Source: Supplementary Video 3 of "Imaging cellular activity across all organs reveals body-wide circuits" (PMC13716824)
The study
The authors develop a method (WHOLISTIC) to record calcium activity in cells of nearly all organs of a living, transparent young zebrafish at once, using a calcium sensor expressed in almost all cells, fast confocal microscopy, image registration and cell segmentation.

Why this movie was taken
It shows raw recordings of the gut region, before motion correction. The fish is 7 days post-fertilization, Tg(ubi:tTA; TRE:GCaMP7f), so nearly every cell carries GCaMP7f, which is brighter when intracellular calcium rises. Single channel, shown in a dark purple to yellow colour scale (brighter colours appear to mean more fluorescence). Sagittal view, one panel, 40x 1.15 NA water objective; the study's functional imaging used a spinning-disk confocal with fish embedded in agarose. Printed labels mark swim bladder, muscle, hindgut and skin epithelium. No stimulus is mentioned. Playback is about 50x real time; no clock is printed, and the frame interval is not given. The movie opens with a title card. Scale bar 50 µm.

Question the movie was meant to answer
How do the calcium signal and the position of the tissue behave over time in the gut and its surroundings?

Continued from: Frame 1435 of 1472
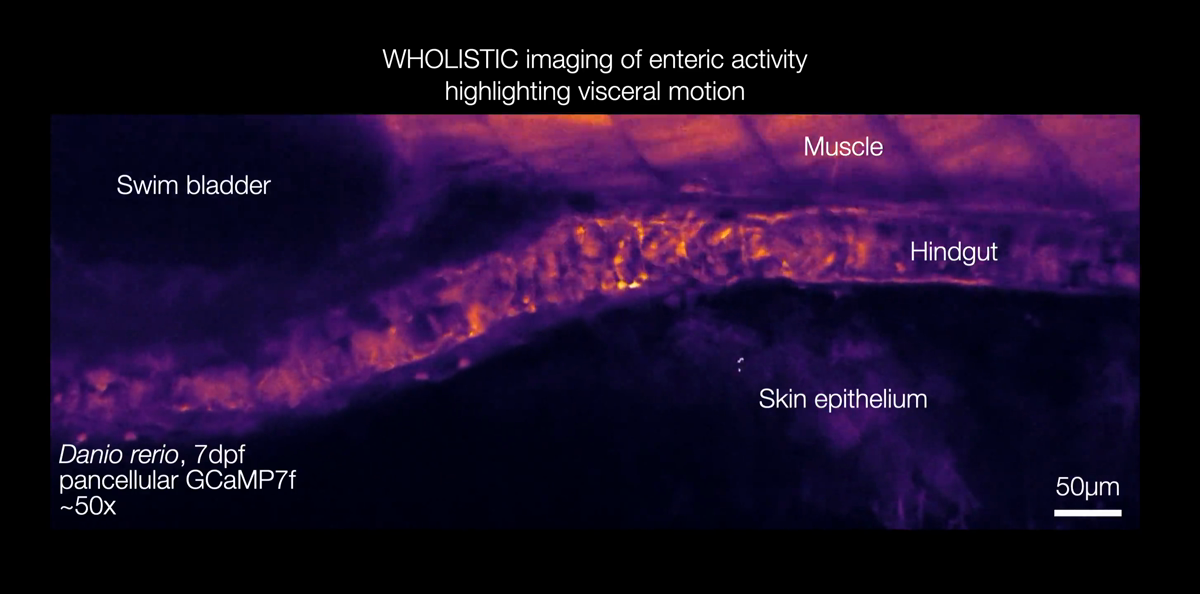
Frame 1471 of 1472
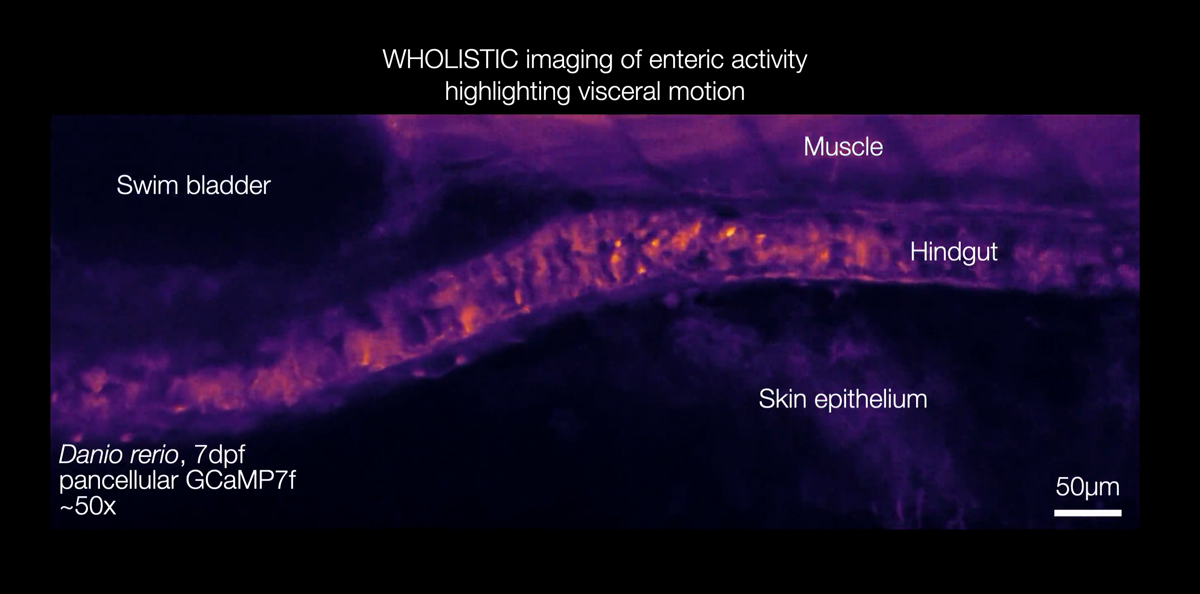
The hindgut finishes its contraction and returns to rest while calcium falls in both gut wall and trunk muscle. At the crest, the bright lower-wall cells fade first, just as the upper part of the cross-strand flares. The strand then thins to a faint process and is gone while the columnar pattern sharpens around it. This order suggests activity passing from the base along the strand, although the relaxing wall also shifts the strand's focus.

Upper-wall brightness extends tailward briefly before fading, while the vent-ward segment widens at most slightly. The wave therefore probably weakened before the vent, unlike the previous one. The tube slims and settles by the end.

Two small spots at the crest flash very briefly, perhaps single-cell transients, while several epithelial cells stay bright. The trunk muscle dims smoothly after its burst without firing again, and this decline does not visibly disturb the gut's recovery. The skin stays quiet.

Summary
The hindgut moves its contents by coordinated contraction: calcium activates smooth muscle in the wall, which squeezes the tube and widens relaxed segments ahead. Here the gut contracted rhythmically, with about 18 waves, one roughly every 70 frames, separated by near-stillness with scattered single-cell flashes. Times are frame numbers, since the movie has no clock.

Almost every wave began at or headward of the arch and moved tailward. Most widened the vent-ward end, from the first (about 229–260) and third (376–409) to the waves ending near 823, 886, 1018 and 1390. Some faded earlier: weak ones around 660 and 1280, and stronger ones after 583, 1207 and 1435.

Trunk muscle fired in at least nine bursts across the field (frames 235, 709, 952, 1021, 1057, 1234, 1339, the graded pair 1387–1393, and 1429), probably attempted swims. A few fibres beside the swim bladder also fired alone (418, 808, 1123). Bursts fell at many points in the gut's cycle, so no fixed coupling is evident. Skin cells brightened singly and at staggered times.

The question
The movie answers the question largely for timing and position, but only partly for calcium. The gut repeatedly bulges, narrows and shears in waves toward the vent, then returns to nearly its starting posture (frames 574, 949 and 1471), while trunk and skin shift little apart from momentary whole-field blurs (223, 418). Signal changes are most convincing as calcium where tissue holds still: trunk bursts (709, 1234), single epithelial flashes (493, 1054) and skin transients (before 1336). The waves of 376–409, 985–1018 and 1354–1384 best link ordered wall brightening with displacement. During contractions, however, outer-wall cells enter focus as calcium probably rises, so raw brightness cannot separate the two. Cell identities, movement of contents and exact speeds also remain unresolved.

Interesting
1. A cell-like strand across the crest flared repeatedly in the same place (around 298, 448, 583, 868, 919, 1000, 1213), sometimes outlasting the squeeze, yet was inconspicuous in other waves, such as those near 390, 540 and 1360. It could be a circular muscle cell, which in larvae is ribbon-shaped and wraps the gut (PMC8821699), an enteric neuron or an interstitial cell. I am confident it recurs, but not of its identity. Cell-type reporters with volumetric imaging could identify it; ablation would test its role.

2. Strong and weak waves shared one rhythm: those near 660, 1165 and 1280 kept the spacing but brightened and deformed the gut little. A pacemaker may run steadily while muscle calcium varies. Larvae are known to show regular tailward movements with little detectable muscle calcium, possibly slow waves, besides stronger propulsive events (PMC8821699). I am fairly confident of the rhythm, but not of a pacemaker. Muscle-specific GCaMP with a calcium-insensitive reference and diameter tracking, with nerves blocked, could test it.

3. Neighbouring skin cells fired separately, and one lit again after fading; some brightened with or just after the burst at 1234. This suggests local keratinocyte signalling, possibly touch-sensitive. I am fairly confident of the transients, but not of a mechanical trigger. Paralysing the trunk muscle or blocking mechanosensitive channels could test it.

